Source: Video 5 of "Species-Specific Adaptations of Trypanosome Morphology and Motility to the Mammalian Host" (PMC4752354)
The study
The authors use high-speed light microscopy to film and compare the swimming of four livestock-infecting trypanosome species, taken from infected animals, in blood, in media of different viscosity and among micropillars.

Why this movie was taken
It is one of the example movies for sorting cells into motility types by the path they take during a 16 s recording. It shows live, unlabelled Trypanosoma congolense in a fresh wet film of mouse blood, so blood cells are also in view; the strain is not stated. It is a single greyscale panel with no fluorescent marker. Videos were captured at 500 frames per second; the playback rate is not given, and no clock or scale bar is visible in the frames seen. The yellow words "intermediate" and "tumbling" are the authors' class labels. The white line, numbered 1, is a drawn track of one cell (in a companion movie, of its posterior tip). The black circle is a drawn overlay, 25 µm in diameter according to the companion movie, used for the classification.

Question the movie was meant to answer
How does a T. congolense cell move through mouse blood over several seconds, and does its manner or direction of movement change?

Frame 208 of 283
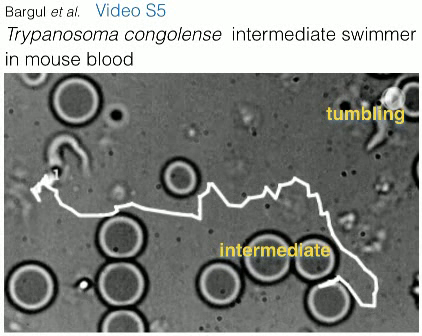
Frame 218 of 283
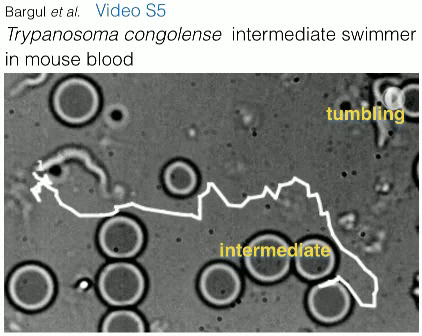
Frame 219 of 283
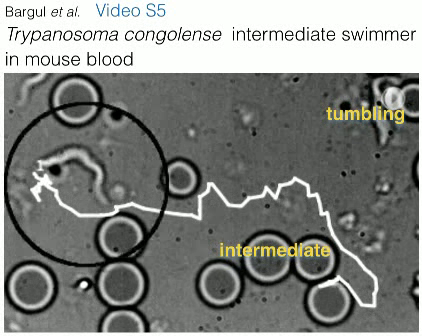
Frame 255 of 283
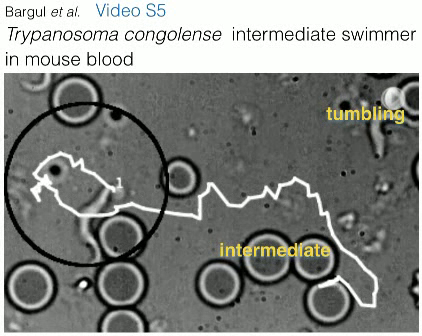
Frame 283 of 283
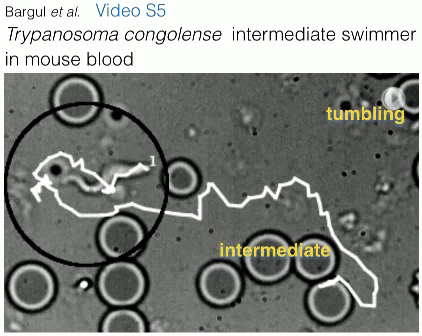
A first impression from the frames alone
Backing up is followed by a large change of heading, like a back-and-refold manoeuvre. In both tracked-cell episodes the posterior leads for a short distance, a bend tightens into a hook or hairpin, and the cell ends on a very different heading. The first episode leads to reversal toward the old path. The second turns the long axis by about 70 degrees. The tumbling cell also backs from a red cell and then points toward a new exit. Seen in frames: the order backing, hairpin, new heading. Established: trypanosomes can reverse their beat. Inference: reversal may serve as a steering step, with the flexible anterior refolding as forward beating resumes, loosely like reverse-and-flick turns in some bacteria.

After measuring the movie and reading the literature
Parasite backs up, folds, and changes heading
A blood parasite sometimes slips backwards, folds its flexible front end and leaves in a new direction, but it also turns just as sharply without backing up, and the link between reversal and new direction was already published.

What could not be shown comes first. The deciding test, turns after backing compared with turns after equal pauses, could not be run on these unevenly sampled frames. The substitute went against the idea: all three forward stretches I traced also turned strongly. The tracked cell turns 142 degrees in frames 138-178 with every traced step forward, and 68 degrees over frames 40-138. The S13 cell swings about 220 degrees over frames 1-401, although the paper's Fig 6F suggests one reversed beat early in that recording.

The parasite normally swims flagellum first, and backing is real. It occurs in all three of the reader's episodes. In frames 186-200 the tracked cell retreats about 2 um, folds into a hairpin by 206 and points elsewhere by 221. The tumbling cell retreats about 3.3 um and then turns by about 50-110 degrees, but its front end is hidden, so no hairpin is seen. The last episode backs 5-7 um; its long axis turns 68 degrees but its rear half only 22, and the movie ends while it is still backing. I found a further episode at frames 4-40: a 2.5 um retreat, a hairpin and a 111-degree turn.

S13 repeats the order in open field: about 80 pixels of backing, a hook at frame 641, then a lasting new heading. About half of that turn comes before the hook. S14 also backs and folds, but its axis returns to within about 5-15 degrees of the old one. So 4 of 5 readable episodes, from 4 cells, ended on a heading at least 50 degrees away; one did not. This is not an exhaustive count.

The mechanism is in print. The source paper describes a T. vivax reversal and brief tumble that changed course by about 30 degrees through reorientation of the flexible anterior flagellum, and plots T. congolense reversals as speed. Figs 1 and 3 show tracks only. An earlier T. brucei study says a few base-to-tip beats suffice to alter direction; others link tumbling or sharp turns to beat reversal. What remains new is a handful of T. congolense heading values.

My reading: ordinary tumbling by reversed or stalled beats, about 75% likely, often helped by red cells. Backing and folding are seen; beat reversal and any steering role are inferred. A dedicated steering manoeuvre is about 10% likely.

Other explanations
1. Obstacle contact does much of the steering here (about 40%; can coexist with the main explanation). FOR: episode 1 begins with the tip at the upper red cell and body over the particle; episode 2 and the tumbling cell are against red cells; the forward turn at 138-178 begins at the particle. AGAINST: S13 backs and hooks in open field. Not tested statistically.
2. The smallest retreats (2-3 um: episode 1 and 4-13) are recoil from anterior bending, not reverse swimming (about 30%). FOR: under a fifth of body length; bend growth at the same time in 4-13. AGAINST: in episode 1 the posterior half and centroid moved before the hairpin closed; episode 2 and S13 are too long.
3. Tracking or drift artefact (<3%). AGAINST: visible in body outlines and centroid; fixed red cells nearly still.
4. Dedicated reverse-and-flick-like steering step (about 10%). FOR: the order in 2 of 4 episodes here and in S13. AGAINST: 3 of 3 forward stretches turned as much or comparably; S14 net change 5-15 deg; episode 2 posterior half only 22 deg; half of the S13 turn precedes the hook.

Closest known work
NEAREST: PMC4752354 (source, opened): same sequence and mechanism, for T. vivax and T. evansi; T. congolense reversal as speed, not heading.
PMC3499580 (opened at search passages): T. brucei; even very few base-to-tip beats during forward swimming alter direction, with rotation perpendicular to the long axis; frequent reversals give tumbling; backward motion as trap escape.
PMC3358310 (opened at passages): T. brucei run-and-tumble model; tumbling linked to beat reversal.
PMC5308837 (opened at passages): T. brucei tumbling and Leishmania sharp turns attributed to beat reversal.
PMC7595685 (abstract only): Leishmania asymmetric base-to-tip beat rotates the cell.
LEFT AS NEW: only heading values for a handful of T. congolense backing episodes.

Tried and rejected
Automatic background-subtraction masks were contaminated by the track, red cells and the circle. Tip positions from newly white pixels were noisy. Both were replaced by hand traces. Wave direction was not measurable. S3, S4 and S9 were not traceable in sampled frames. Matched-pause test not possible. The tumbling cell's frames 1-184 were viewed but its backing was not counted, so the 5 episodes are not an exhaustive list. The first version judged S14 by eye; it is now traced, with part of its posterior hidden by red cells and marks.

